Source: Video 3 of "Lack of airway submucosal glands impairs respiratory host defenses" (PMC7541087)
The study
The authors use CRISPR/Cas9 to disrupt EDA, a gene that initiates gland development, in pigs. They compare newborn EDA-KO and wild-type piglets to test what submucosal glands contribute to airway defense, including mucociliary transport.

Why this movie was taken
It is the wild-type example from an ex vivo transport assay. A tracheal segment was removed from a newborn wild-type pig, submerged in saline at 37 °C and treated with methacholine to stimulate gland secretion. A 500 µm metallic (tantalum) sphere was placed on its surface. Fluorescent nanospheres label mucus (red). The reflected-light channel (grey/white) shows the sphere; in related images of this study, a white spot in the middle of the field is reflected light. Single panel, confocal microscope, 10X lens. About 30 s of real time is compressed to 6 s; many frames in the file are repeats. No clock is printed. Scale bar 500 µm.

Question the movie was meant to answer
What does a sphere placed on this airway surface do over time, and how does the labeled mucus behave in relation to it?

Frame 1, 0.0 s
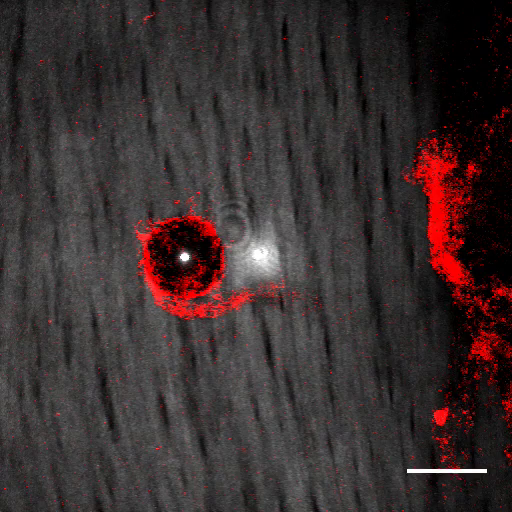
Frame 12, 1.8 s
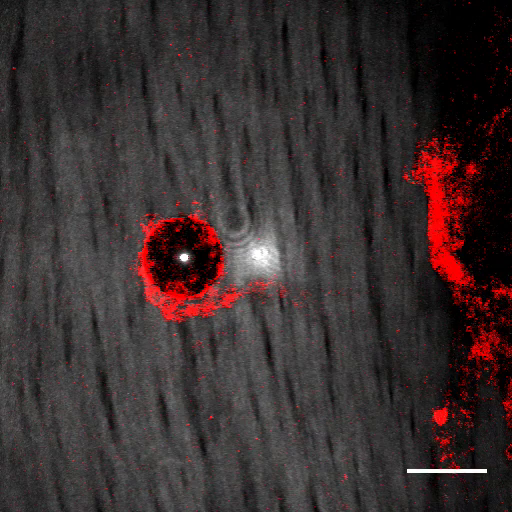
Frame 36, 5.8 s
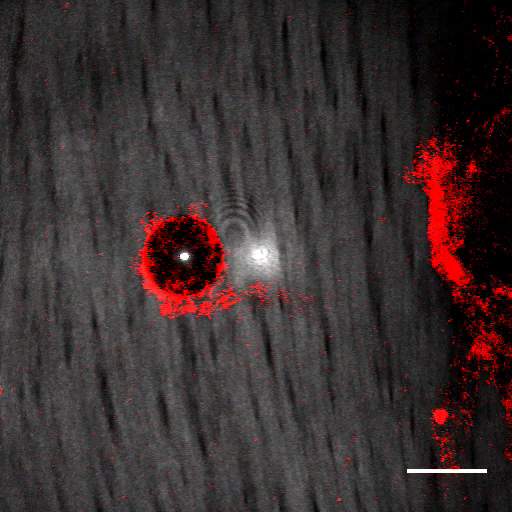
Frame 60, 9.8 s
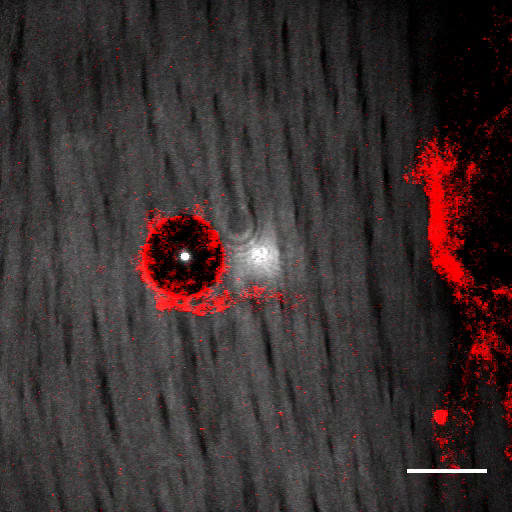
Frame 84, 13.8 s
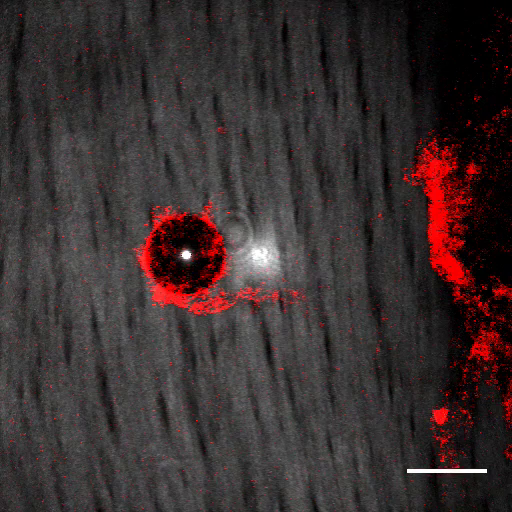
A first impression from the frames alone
Coat turning reverses and mucus is re-posed in about 2-3 s before the load is released. Seen: for about 17 s the coat turns slowly clockwise around a sphere that stays in place. Between about 17.7 and 20.7 s the sense reverses. The clump under the sphere slides around the rim and the tail leaves from the flank that becomes the leading side. Only then does the sphere move in growing steps. Mucus was attached throughout, so attachment alone was not enough; its position or tension may be what matters. Inference: an off-centre strand gives torque until it swings into line, or wound mucus or a hidden tether lets go. That would make transport of large loads a two-state, stick-then-release process. One run only, and the trigger is not visible.

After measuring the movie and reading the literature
Mucus strand turns sphere around before towing it
In one recording from a normal pig windpipe, a metal ball slowly turning in place reversed its turning as its attached mucus swung from behind it to its leading side, and about two seconds later it was carried off.

The tests that would settle cause, namely cutting the strand, faster imaging and many wild-type spheres, cannot be run here. Everything below concerns one sphere and one departure (1 of 1).

The airway carries a half-millimetre sphere coated in labelled mucus, with a clump beneath it and a tail to its right. The file holds 31 distinct images about a second apart, and the tissue does not drift. The coat first turns clockwise by about 31 degrees, unevenly, then turns anticlockwise at up to 20 degrees per second for 12 consecutive steps. A three-dimensional fit, checked on synthetic rotations, agrees and shows a slow backward roll beforehand.

In order: the right part of the strand stops following the coat at about 15-17 s; strand and coat both reverse in the same second, the strand faster; about two seconds later the sphere takes its first clear step, and two seconds after that it exceeds 100 µm per second. From frame 108 to 126 the clump swings 82 degrees while the coat turns 46. Later a thin link joins the sphere to a clump ahead.

The best account is that ciliary spin is overridden when the strand is carried forward, pulls off-centre and tows the sphere. The swing and order are seen; the pull is inferred. Evidence against a tidy version is real. The strand does not reverse measurably before the coat. The coat keeps turning after the strand has settled. Onset is graded, so a two-state release is not shown. An apparent withdrawal of the mucus belt failed a threshold check and was dropped. The gland-less sphere in Video 4 mostly turns one way and does not leave, but 20 of 119 steps are reversed, and a three-dimensional refit supported 4 of 8 tested. Brief reversal is therefore no sure sign of release; the sustained one here is a single case. A hidden tether letting go remains possible.

The source paper says strands wrap and pull spheres off and that gland-less spheres spin by ciliary action, and Figure 6D prints stills of this event. The reversal and its lead are not in the passages found. Related work reports particles waiting for capture, strand recoil, strands turning without a load and intermittent bundles. The original sphere paper could not be opened.

This is a well-measured single case of a known process, with a testable but untested idea about strand position.

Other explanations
(a) A hidden tether or wound mucus lets go: ~22%. For: sphere creeps back up to ~11 µm at 90-108, mucus under it re-forms. Against: gradual onset, no fragment seen left behind; the belt-withdrawal evidence failed a threshold check. Can coexist with the main account.

(b) A new unlabelled strand or changed local flow moves mucus and sphere together: ~10%. For: strand and coat reverse in the same interval; trigger not visible. Against: the strand outruns the coat; no tissue shift.

(c) The sphere moves first and the strand trails: ~2%. Against: measured order in this run.

(d) Artefact: <1%. Repeats removed, drift small, synthetic rotations recovered, strand-free rim agrees.

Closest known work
Nearest opened: PMC7541087 (source; passages read; Fig. 6). Same event; strand towing is stated. Left as new: the measured reversal of turning and its ~2 s lead in one sphere.

PMC6485365 (Fischer 2019, original sphere assay): could NOT be opened; it may describe this.

PMC13345036 (opened): 102 µm particles stay still until strands capture them; no rotation match.

PMC9060506 (opened): stretched, anchored CF strands recoil with microdisks; same strand tension, no sphere turning.

PMC10661087 (opened): model of strands turning across flow by goblet-cell pinning; no load.

PMC5596833 (opened): intermittent, multiply anchored bundles; no sphere.

PMC8620232 (opened): threads collect and clear particles; no load rotation in passages returned.

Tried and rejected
Raw-frame timing: 185 frames are 31 images. Rotation as drift: rejected. Rotation driven only by strand pixels: strand-free rim agrees. Strand reversing before the coat: not resolved; same 1-s interval. Belt withdrawal from lower left: dropped, threshold-dependent. Backward creep as elastic loading: about a pixel per step, not accepted. KO sphere never reverses: withdrawn. 20 of 119 two-second steps are negative, including consecutive ones (765-769); re-fitting 8 flagged steps in 3-D gave negative in-plane turning in 4, zero or positive in 4, while 5 of 5 positive steps were confirmed. The KO sphere tumbles and fits are coarser (8-deg grid), so brief reversals cannot be excluded.

